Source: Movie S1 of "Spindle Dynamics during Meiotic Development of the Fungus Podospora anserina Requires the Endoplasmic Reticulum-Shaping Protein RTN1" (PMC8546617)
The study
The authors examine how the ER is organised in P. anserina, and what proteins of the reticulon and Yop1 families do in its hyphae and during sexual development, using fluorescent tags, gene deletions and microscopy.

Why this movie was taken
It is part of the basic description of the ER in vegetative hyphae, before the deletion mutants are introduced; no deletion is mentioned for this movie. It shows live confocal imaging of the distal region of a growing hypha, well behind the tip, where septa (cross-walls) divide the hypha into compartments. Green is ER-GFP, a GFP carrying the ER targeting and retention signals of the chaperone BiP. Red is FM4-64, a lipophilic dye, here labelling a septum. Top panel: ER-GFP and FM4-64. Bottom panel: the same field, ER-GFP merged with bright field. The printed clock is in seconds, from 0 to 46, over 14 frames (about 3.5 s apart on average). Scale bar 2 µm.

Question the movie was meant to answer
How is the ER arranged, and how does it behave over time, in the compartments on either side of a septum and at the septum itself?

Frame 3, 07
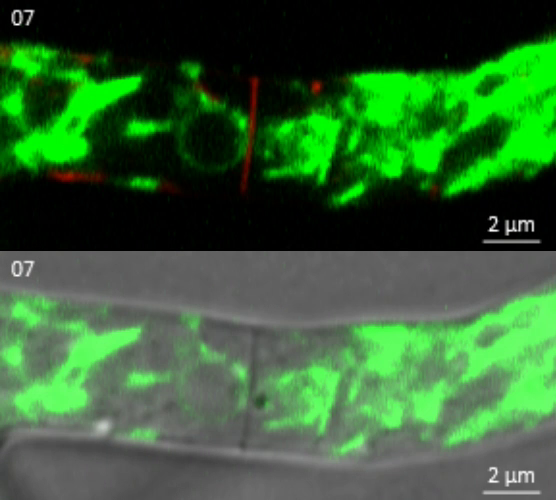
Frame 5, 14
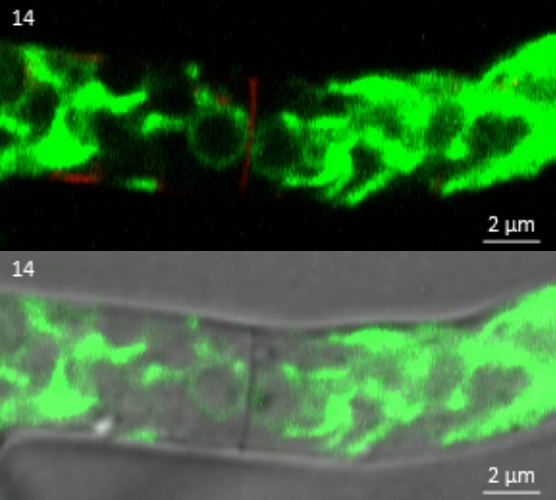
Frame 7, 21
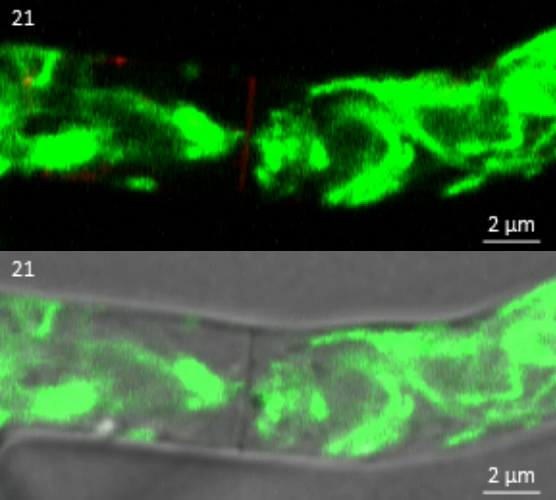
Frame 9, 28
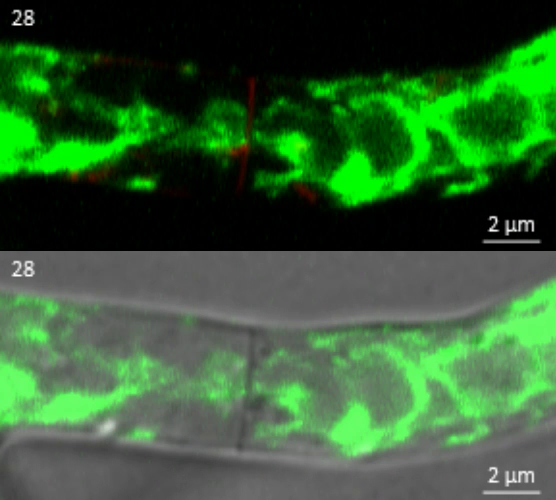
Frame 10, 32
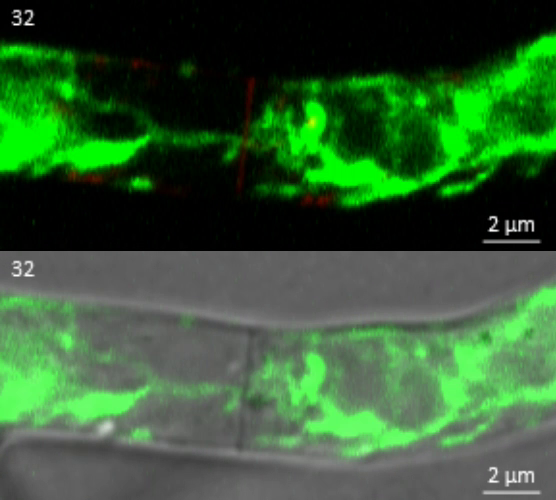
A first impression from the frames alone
ER-rimmed bodies may cross the septum one after another. Seen: an ER-rimmed body on the sparser side nears the wall and shrinks in outline (frames 3-5). A faint rim appears directly opposite at 14 s and the first body is gone by 17 s. At 21 s a rounded ER-poor space sits deeper in the other compartment, cupped by ER. A second rimmed body reaches the wall at 24 s, blurs by 28 s while another rim faces it, and by 32-35 s two rounded spaces lie side by side on the receiving side. Known: nuclei and other organelles can squeeze through septal pores in filamentous ascomycetes. Inference: two large organelles may have passed within about 20 s. Other rounded spaces were already in the dense compartment, and one focal plane cannot prove identity.

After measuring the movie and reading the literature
One, probably two, nucleus-like bodies cross a wall
In one hypha of a living fungus, a round nucleus-like body shrinks on one side of a cross-wall while a matching one grows directly opposite, and about 14 seconds later a second body probably follows; a dark dot beside the wall fades around both times and then recovers.

The decisive test, fast z-stacks with a nuclear marker, cannot be run on this one-plane movie. All that follows is one septum in one hypha, with one crossing measured on both sides and a second probable.

The first reader saw ER-rimmed bodies apparently crossing a septum in succession. Between 3 and 14 s a ring of ER on the left shrinks from 2.51 to 1.98 µm, while a second ring directly opposite grows from 1.01 to 1.83 µm between 10 and 14 s. By 17 s the left ring is gone and an ER-poor area lies on the right. Crude sphere volumes sum to 5.9-7.3 µm3, against 6.6-8.3 before. The match is rough: shrinkage starts before a right lobe is visible, and right-side outlines after 14 s are irregular. Passage through the pore remains the simplest reading.

At 24 s another ring (1.89 µm) touches the wall with an ER-poor space already facing it. By 28 s the left part is small and filled in; by 32 s only a thin strand remains. No clean fit exists on the receiving side, where other rounded spaces were already present.

Bright field adds a partly independent check. A dark dot about 0.5 µm wide at mid-wall, on the right face, fades from about 47 to 30 at 14 s and to 25 at 28 s. Integrated darkness recovers between, peak darkness only to 39. The dot lengthens in both dips, while septum landmarks and sharpness show no such dips. Against a link, it is undimmed at 10 s, when the right lobe is already visible, and its centroid does not shift relative to the septum. It may simply be masked. Its identity is unknown, and the permutation value is post hoc.

The bodies are probably nuclei: the paper shows DAPI-stained nuclei inside such rings (Fig. 1D, E). Direction relative to the tip and driving force are untested. None of four other movies shows a septum in the frames sampled.

The paper already reports the core event: its Movie S1 legend notes "the transfer across the septum of a large spherical structure likely representing a nucleus". Nuclei squeezing through septal pores are also documented in Podospora and Neurospora trichogynes. Left over, as far as I read, are the probable second passage and the dot's fading, which touches on the argument that pore-tethered bodies impede nuclei but cannot settle it. The observation is real; the interpretation is well supported for one body, weaker for the second, and mostly not new.

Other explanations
1. Depth change: the left body leaves focus while another rises opposite (4% first, 17% second). For: single plane, and early shrinkage without a visible right lobe. Against: needs timed coincidences at one wall position; bright-field sharpness is steady while the dot fades.
2. The body is a vacuole or other ER-wrapped organelle (15%). For: no nuclear dye. Against: DAPI nuclei lie within such ER rings; no red outline seen.
3. Only one body crosses, and the second is a mix of spaces already in the right compartment (included in the 20% that the second does not cross). For: such spaces exist in frames 4-7, and frame 8 already has one opposite the ring. Against: the left ring of frame 8 is gone by frame 10, and a deeper space is separately visible in frames 7-8.
4. Display artefact, splice or drift (<2%). Septum drift is 7-8 px over 14 frames; controls are flat apart from one bright-dot spike.
5. For the dot only: optically masked by the passing body rather than deformed (about 55%). The unchanged centroid favours this; the lengthening favours deformation.

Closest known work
Nearest: PMC8546617 (source, opened by passages). Same movie; its legend reports the transfer of one likely nucleus. Left as new: a probable second passage, the measurements, and the fading of the dot.
PMC13556228 (2026, opened by passages): P. anserina male nuclei in trichogynes stretch through septal pores; vegetative pores put at about 200 nm (data not shown). Same species and act; differs in cell type and in long, stretched nuclei.
PMC8509652 (opened by passages): the same in N. crassa trichogynes, stretching to 40 µm at septa.
PMC2690989 and PMC2694278 (opened by passages): Woronin bodies are pore-tethered in most filamentous ascomycetes and cortical in Neurospora and Sordaria; pore tethering is argued to restrict passage of large organelles. The passages read do not report a pore-side body disturbed by a crossing nucleus.
PMC10782954 (opened by passages): Podospora peroxisomes; nothing returned on a body at the pore.
PMC5345055, PMC5745230: search abstracts only.

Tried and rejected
A brute-force ring search returned no output. Inner-edge contours were unreliable where rims were patchy (L1, L9, R6, R8), so only the trend in frames 2-5 is used. A kymograph was too coarse at 3.5 s to show identity. Bulk green left versus right is not used as proof of transfer (bleaching, saturation, out-of-plane ER). The claim that the dot is pushed aside was dropped because its centroid keeps its distance from the septum. Four other movies gave no septum to test.

